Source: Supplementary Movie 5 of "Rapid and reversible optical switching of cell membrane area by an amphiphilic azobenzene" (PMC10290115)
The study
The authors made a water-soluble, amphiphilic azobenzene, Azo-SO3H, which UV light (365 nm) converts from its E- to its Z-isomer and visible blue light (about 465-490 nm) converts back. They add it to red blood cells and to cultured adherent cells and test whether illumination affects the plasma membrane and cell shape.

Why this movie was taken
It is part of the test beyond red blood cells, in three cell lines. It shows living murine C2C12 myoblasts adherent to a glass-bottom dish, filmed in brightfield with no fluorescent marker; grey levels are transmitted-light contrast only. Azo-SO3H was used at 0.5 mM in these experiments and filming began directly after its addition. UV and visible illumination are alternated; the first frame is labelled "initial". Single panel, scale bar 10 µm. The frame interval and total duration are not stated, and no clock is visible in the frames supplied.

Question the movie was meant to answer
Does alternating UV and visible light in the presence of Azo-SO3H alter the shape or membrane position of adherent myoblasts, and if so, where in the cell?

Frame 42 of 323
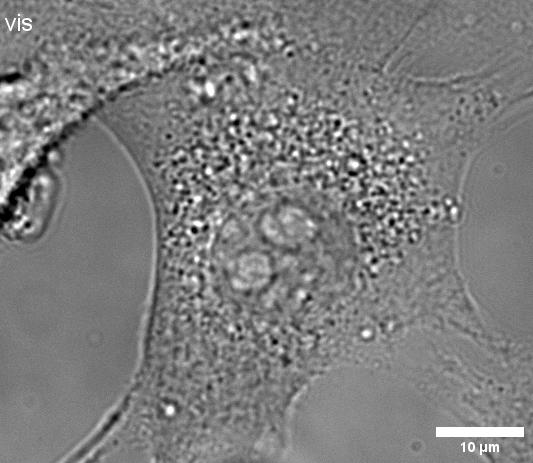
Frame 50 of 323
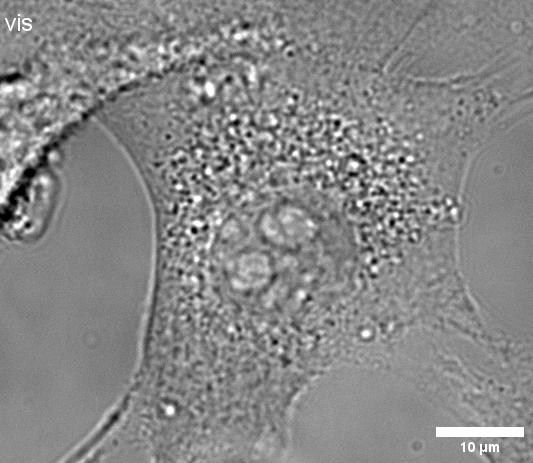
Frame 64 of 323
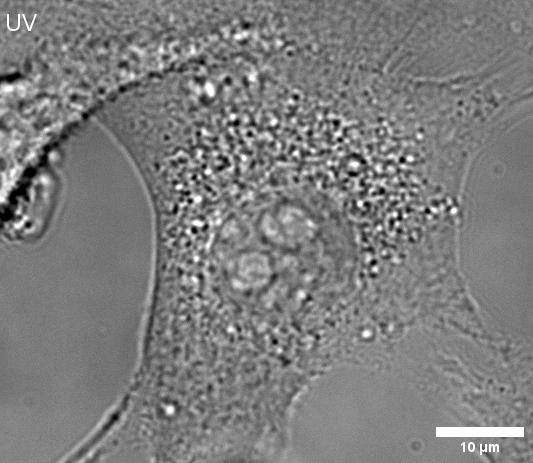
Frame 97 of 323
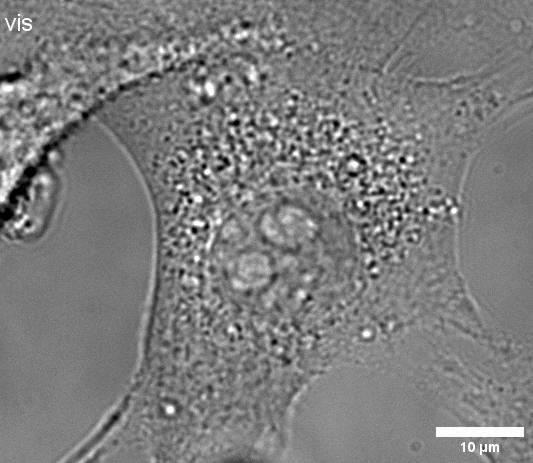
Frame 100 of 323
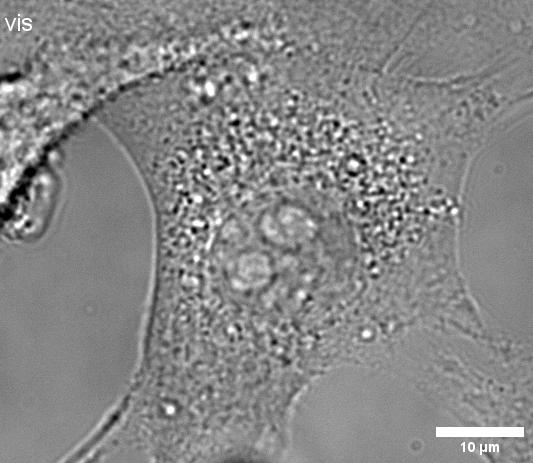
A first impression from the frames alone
Five reversible sub-micrometre retractions under UV, each released by visible light. The frame-by-frame notes record inward steps near frames 25, 75, 125, 175 and 223, and outward steps near 47, 98, 148, 197 and 246. The two opposite borders converge by about 0.07-0.2 µm while the nucleus moves only 0.01-0.03 µm. The steps are too small to see by eye in the contact sheets and need edge tracking. Established: Z-azobenzene is bulkier than E and in some membranes expands the bilayer, so simple area gain would predict slack rather than retraction. Inference: UV probably raises the inward pull, either by Z-isomer leaving the outer leaflet and raising tension or by activating myosin.

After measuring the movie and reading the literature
Myoblast edges retract under UV, as already reported
With a light-switchable soap-like molecule in the medium, the free edges of a muscle precursor cell jump inward by about a tenth of a micrometre or less each time UV is applied and largely move back under blue light, which is what the paper itself reports and explains.

Two limits come first. The decisive tests (edge tracking without the compound, a tension probe, myosin inhibition) cannot be run on the supplied movies. And the right border's fringe contrast changes with light by up to 27%, so focus or cell height may contribute on that side.

Within those limits the movement is real. In this one C2C12 myoblast the left free border steps inward by 61-85 nm in 5 of 5 UV periods and outward by 46-66 nm in 5 of 5 visible periods, against a scatter of 4 nm. The right border moves the opposite way by 66-101 nm measured at the fringe trough, but patch tracking passes in only 3 of 5 UV and 2 of 5 visible steps. Narrowing between the borders passes in 5 of 5 UV steps; re-widening in 3 of 5. Four of six border patches pass every step, one patch almost none. The nucleus moves 13-33 nm.

A stage shift would carry both borders the same way. On the left, the fringe's peak, midpoint and trough move together with amplitude steady within 4%. An imposed 80 nm shift is recovered as 76-79 nm, while blur moves the midpoint by about 2 nm. Switching the visible lamp off leaves the left border in place. Printed labels run 10-13 frames ahead of the movement, so they are not lamp times.

Repeats are uneven. Three of four AB1167 borders pass every step and an adhesive margin does not; in HeLa only one of four borders moves both ways. The aspirated red-cell tongue cycles plainly.

The best explanation is the authors': Z binds about 40% less, membrane area falls under UV and unattached arcs are drawn in; E re-inserts under visible light. The reader's first alternative matches this. Its second, myosin, is poorly supported, since the left inward step ends within about two frames and red cells respond likewise. Cause, area and tension were not measured in this cell. Azo-PC vesicles instead grow under UV; that sign depends on partitioning is inference.

The finding is not new. The text reports contraction under UV and expansion under visible light in all three lines, in non-adherent parts. Fig. 7b plots it for eight C2C12 measurements and Supplementary Fig. 14 shows flat controls. What remains is a distance in nanometres for one cell and an overshoot in two first steps, too thin to build on.

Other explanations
(1) Focus or cell-height change making fringes shift: against it, joint shift of left fringe features, stable left amplitude and the blur control; for it, right-border amplitude changes of up to 27% and debris contrast steps. As sole cause 0.06; as a contributor on the right it remains open. (2) Image shift: opposite borders move opposite ways; under 0.01. (3) Light or heating alone: left border holds after visible lamp off, compound-free autocorrelation flat; 0.03. (4) Myosin activation: left inward step is essentially complete in about two frames, roughly 0.2 s if the Fig. 7 time axis applies (inference), and RBC respond the same way; 0.03 as primary driver, contribution not excluded. (5) Z as area expander: opposite sign; 0.02. (6) Volume, osmotic or curvature change without area loss: not separable here; 0.06.

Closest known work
PMC10290115 (the source paper, opened): same movie, direction, reversibility and mechanism; left over is only the per-border distance in nm. Nearest other paper opened: PMC10625111 (passages): azo-PC vesicles switch reversibly with 365 nm and blue light, but area rises under UV; opposite sign, model membranes. PMC10591468 and PMC7175258 (search only) and PMC11600573 (search only): other membrane-targeted azobenzenes, other read-outs.

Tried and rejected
Focus (fringe features, amplitude, imposed shift and blur; not fully excluded on the right), image shift, visible-lamp brightness, random-frame null. Neighbour-cell debris is no fixed reference; it drifts by hundreds of nm. First tracking run gave no output and was rewritten. Difference spikes follow brightness in part. RBC tongue minimum tracking and HeLa label reading failed. Labels rejected as lamp times.

